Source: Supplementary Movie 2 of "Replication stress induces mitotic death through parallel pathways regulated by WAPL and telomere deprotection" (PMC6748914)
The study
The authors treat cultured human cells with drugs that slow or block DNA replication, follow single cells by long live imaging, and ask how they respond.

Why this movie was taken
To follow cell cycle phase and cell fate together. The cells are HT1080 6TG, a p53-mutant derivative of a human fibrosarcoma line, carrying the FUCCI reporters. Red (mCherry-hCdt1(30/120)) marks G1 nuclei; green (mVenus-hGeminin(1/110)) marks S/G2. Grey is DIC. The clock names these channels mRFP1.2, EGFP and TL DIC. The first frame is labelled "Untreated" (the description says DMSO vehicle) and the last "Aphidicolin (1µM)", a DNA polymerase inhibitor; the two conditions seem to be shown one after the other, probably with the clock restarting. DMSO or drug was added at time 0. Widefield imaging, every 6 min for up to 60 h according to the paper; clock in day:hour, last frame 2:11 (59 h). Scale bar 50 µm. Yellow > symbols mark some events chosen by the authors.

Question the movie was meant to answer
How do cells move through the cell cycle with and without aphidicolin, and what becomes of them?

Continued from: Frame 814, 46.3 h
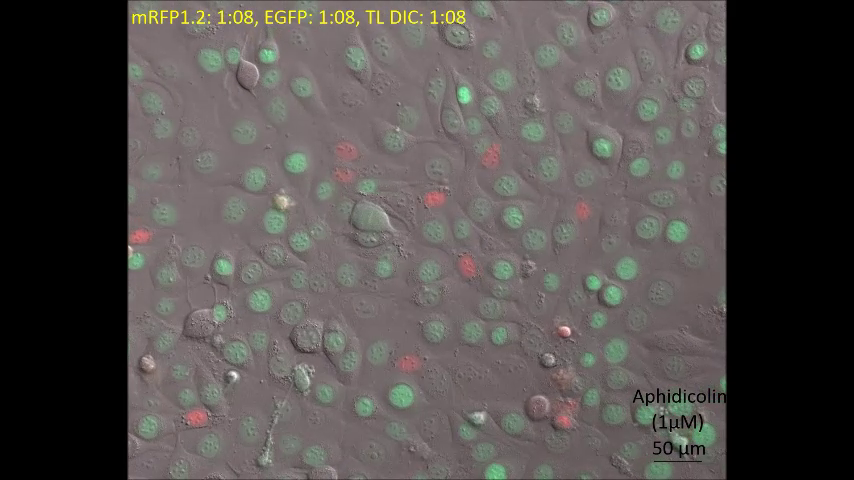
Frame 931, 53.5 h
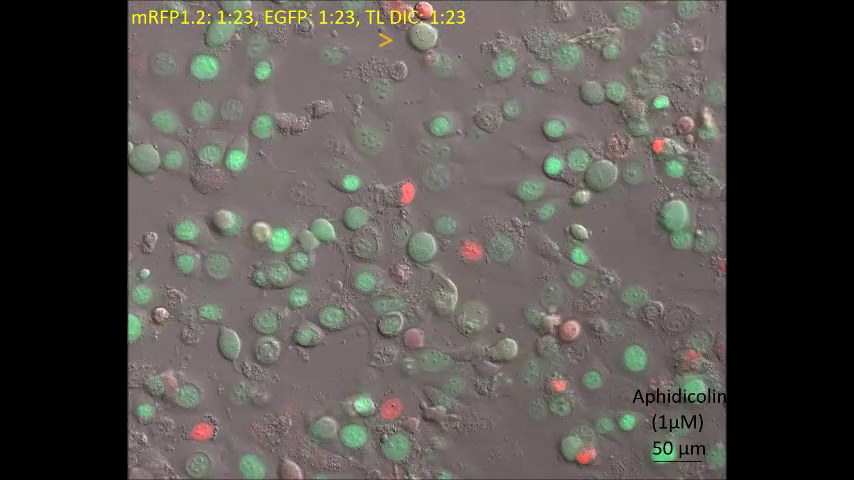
From 32 to 47 h by the clock, the aphidicolin population moves from prolonged S/G2 into widespread rounding and death. Many cells swell into smooth balls with geminin spread through the body, as expected after mitotic entry, so the leak I described has become a common route.

The marked cells show how it ends. One rounds near 33 h, stays round and grows paler, then blebs and fragments by 39.5 h. A second carries a metaphase plate at 36 h that later becomes indistinct, blebs abruptly at 40.5 h and is drawn into ragged strands within an hour. A third blebs from 43 h, shrinks, and puts out long arms by 44.5 h. At lower left, an unmarked cell beside an hCdt1-positive one holds its plate from 38 to 42 h and breaks down the same way at 43 h. None divides and geminin persists while they are round, so the spindle checkpoint probably keeps APC/C off until they die. Damaged or underreplicated chromosomes are the likely trigger, but the frames cannot show them.

Another marked cell, with a plate until about 45 h, is still round. A right-hand cluster breaks down into debris, and gaps no longer refill. Small round hCdt1-positive cells suggest other routes to death, while many geminin-positive nuclei remain intact.

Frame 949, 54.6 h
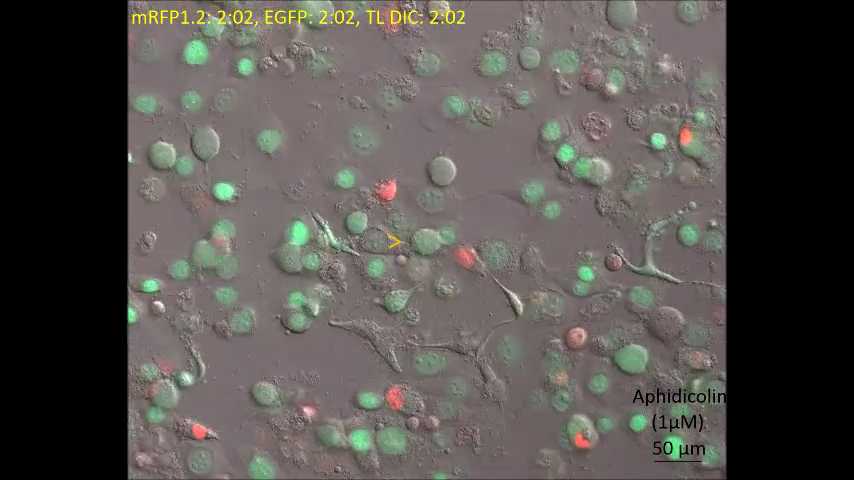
From 47 to 50 h, many aphidicolin-treated cells reach mitosis, and those that rounded earlier die without dividing. To the left, a spread cell rounds and releases geminin through its body within about half an hour, probably as its envelope opens, and shows no daughters about two hours later. The newly marked central cell, which rounded near 47 h, stays round throughout, fitting a spindle checkpoint held by damaged or underreplicated chromosomes.

The top marked cell, which had shown a metaphase plate, ends at least five hours of rounding at 48 h: it bursts into a ragged body and is a thin strand within an hour. Others repeat that sequence. A geminin-filled cell in the left-central group blebs just before it becomes a thin spindle, and one near the right edge crumples, then throws out long branches and soon pulls back. Both keep geminin, so normal APC/C-driven exit is unlikely. In this line under the same drug, cells with labelled chromosomes also bleb before stretching into strands, so these shapes are probably dying cells, not respreading ones. A pale cell below becomes angular, then spindle-shaped; with neither reporter evident, slippage remains possible.

Intact geminin-positive nuclei persist, so entry is still staggered.

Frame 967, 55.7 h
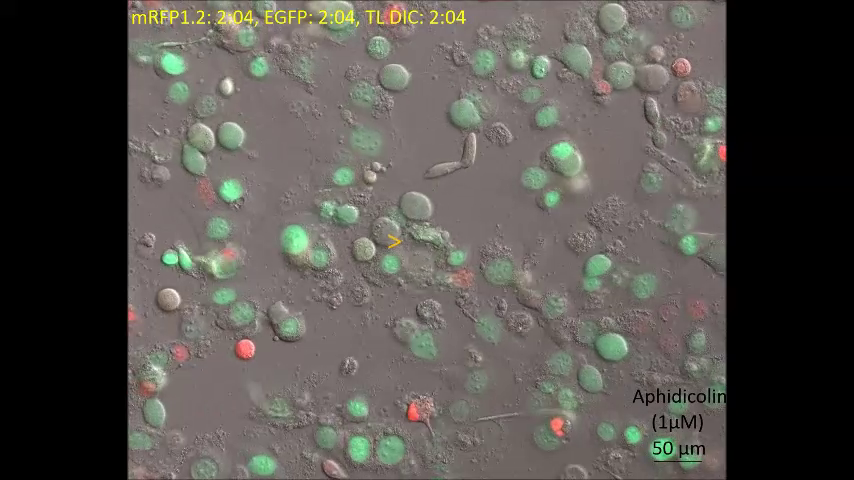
From 50 to 52 h, aphidicolin-treated cells keep entering a rounded state, and long-rounded cells now die without dividing. The marked central cell blebs near 51.7 h, about four and a half hours after it rounded, and within half an hour crumples into a granular mass that keeps faint geminin. A neighbour further left collapses just as abruptly. This fits death in mitosis. In other human cells arrested by spindle drugs, slow Mcl-1 loss over several hours acts as an apoptotic timer (PMC6120658); the delay here is similar, although the frames cannot test that mechanism.

Just below, another round cell shrinks to a pale, irregular body, losing geminin in roughly 20 minutes. With no daughters visible, leakage from a dying cell is likelier than APC/C-driven exit.

The geminin-positive spindle in the left-central group pulls back into a compact body. Such recoil after blebbing shows that its cortex can still contract, not that the cell has recovered. Pale, branched cells below thin and break up, weakening the case for durable slippage and respreading.

Fresh smooth balls gather at upper right, so entry remains staggered.

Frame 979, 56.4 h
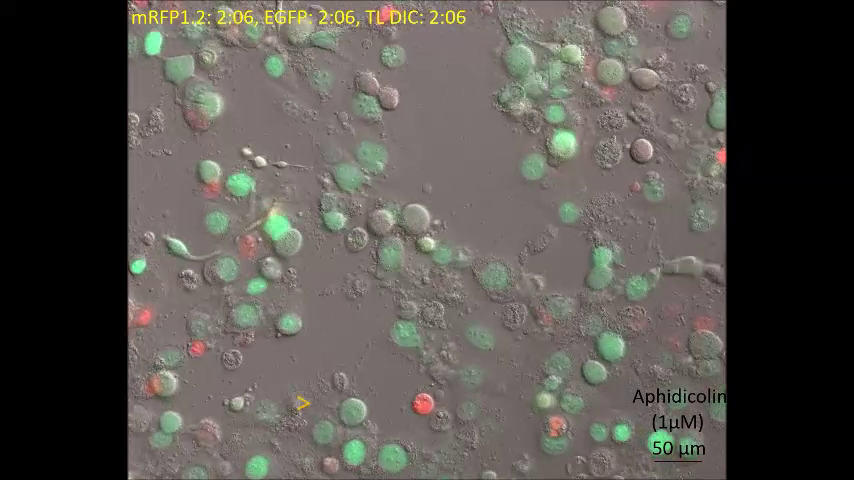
From 52 to 54 h, aphidicolin-treated cells still enter mitosis while longer-rounded neighbours leave the round state abnormally. The newly marked cell at lower left shows late entry: its bright geminin-positive nucleus gives way within about 40 minutes, by 53 h, to a smooth ball with geminin throughout, probably as the envelope opens. It shows no metaphase bar or division yet.

Exits are fast. A large ball near the right edge becomes an elongated pale cell within about 20 minutes. In the left-central group, a pale round cell stretches, becomes lobed and gains a faint hCdt1-channel tint. Another, in the upper centre, becomes two joined, tinted bodies. Division or slippage with returning hCdt1 is possible, but blebbing death with autofluorescence fits such rapid change as well.

A very thin cell nearby breaks into beads, clearly a death-like ending. The granular remnant at the previous mark is drawn into a strand near 53.5 h and recoils into a small ball by 54 h. In apoptotic T cells, string-like protrusions form only after blebbing begins (PMC4490561), so this movement fits the late stages of death. A round hCdt1-positive cell loses its signal within about 20 minutes and turns granular, suggesting membrane rupture and death outside S/G2.

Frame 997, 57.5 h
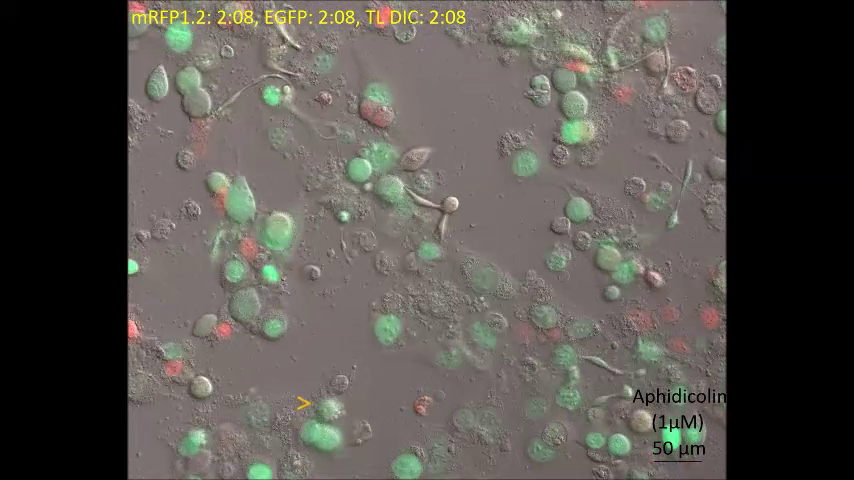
From 54 to 56 h, aphidicolin-treated cells still enter mitosis late, and the ones that rounded earlier die without clear daughters. In the left-central group, geminin spreads from one nucleus through its cell, which becomes a smooth ball within about 40 minutes. A second cell fills with geminin an hour later, so replication stress is still delaying entry rather than preventing it.

The marked cell keeps its smooth, round form until the last 20 minutes, then turns granular with faint geminin remaining, about three and a half hours after it rounded and without dividing. This is consistent with death in mitosis.

Other cells die through violent reshaping. A pale cell in the central pair buckles, becomes a long bent strand, then pulls back into a small ball with tails. At lower right, geminin-positive material stretches into looping strands and later shortens. Probably the actomyosin cortex and microtubules lose balance while some energy remains. This weakens slippage and respreading as explanations for such shapes.

Two round, strongly hCdt1-positive cells abruptly shrink into dim granules, again showing death outside S/G2.

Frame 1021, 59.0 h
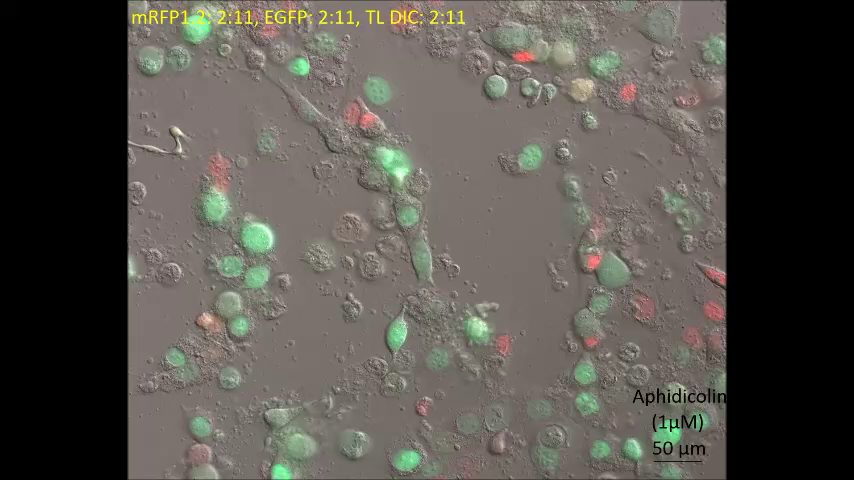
By 59 h, the end of the aphidicolin record, late mitotic entry and death still run side by side, and the adherent survivors draw cells and debris into narrow cords, leaving bare ground. Contraction by cells that still grip the dish is the likely cause. One geminin-positive cell in the central cord stretches into a spindle with its reporter still strong, so some cells may remain alive and undivided.

In the left-central group, a large cell smooths into a geminin-filled ball and stays undivided for over two hours, while its egg-shaped neighbour turns granular near the end. Nearer the centre, a pale cell rounds within about half an hour, holds for roughly two hours, then blebs. The marked remnant is drawn into a curved strand by 57.5 h, recoils near 58.5 h and then breaks up, completing the same sequence as the earlier marked deaths.

No clear daughters appear. Unlike the dividing control, many aphidicolin-treated cells passed from prolonged S/G2 into abnormal rounding and death, although some geminin-positive nuclei remain intact and their fate is unknown. FUCCI cannot show whether those cells finished replication.

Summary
HT1080 cells normally clear hCdt1 as they enter S phase, accumulate geminin through S/G2, then destroy geminin through APC/C as mitosis ends. The vehicle-treated cells began asynchronous and sparse, formed a nearly continuous layer by 32 h on the clock, and became richer in G1 nuclei by 44 h. They still divided at 58 h, even as contracting cells opened local clearings from 48 h. Mitoses followed closely took about an hour or less from rounding to division.

The aphidicolin-treated cells also began mixed. Most moved from hCdt1 to geminin by 10–15 h, then stayed geminin-positive with enlarging nuclei to 32 h. Replication had probably slowed while growth continued and checkpoint signalling restrained CDK1. Early divisions finished within about an hour, and some slower ones still succeeded at 16 and 27 h. The first marked death came at 18 h, almost five hours after rounding. From 32 h, rounding and death became widespread: geminin-filled cells, some with a metaphase plate, stayed round for hours, then blebbed and stretched or fragmented without daughters. Intact geminin-positive nuclei remained beside debris at 59 h.

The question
The movie answers well for marked cells and for the population, less well for the rest. Untreated cells cycle and divide repeatedly; both phases coexist at 0, 50 and 60 h (movie 0.0, 23.2 and 27.7 h). Aphidicolin-treated cells enter S phase, linger in S/G2, then often round late and die. Geminin-positive nuclei, smooth round cells and debris at 47 h (movie 53.5 h), then bare ground and remnants at 59 h (movie 59.0 h), show this. Four marked cells followed from rounding died 3.5 to 6 h later with geminin still present, consistent with death in mitosis. FUCCI cannot separate S from G2 or show whether replication finished. Some divisions succeed, death outside S/G2 and undivided survivors also occur, and slippage remains possible.

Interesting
Strongly hCdt1-positive cells divided repeatedly in the control, about every 16 h, with little visible geminin, yet several lost hCdt1 under aphidicolin by 29 h. The reporter may be overexpressed, masking geminin, and cleared only during a long S phase. I am confident of the mismatch, less of the cause. Tracking isolated clones with EdU and PCNA would test it.

Rounded aphidicolin-treated cells blebbed, then became spindles, arms or looping strands, often keeping geminin, and some recoiled. Contractility probably persists after death has begun, so a stretched shape is a poor sign of survival. The order is clear, its mechanism a guess. Membrane-integrity and caspase reporters, with myosin inhibition, could time death and test contractility.

A metaphase plate did not predict outcome under aphidicolin: plate-bearing cells divided at 16 and 27 h, whereas others died after 36 h. Underreplication may build up with time in the drug, making the spindle checkpoint harder to satisfy. The contrast is clear but rests on few cells. Measuring chromosome alignment, cohesion and mitotic DNA synthesis against S-phase length would test it.

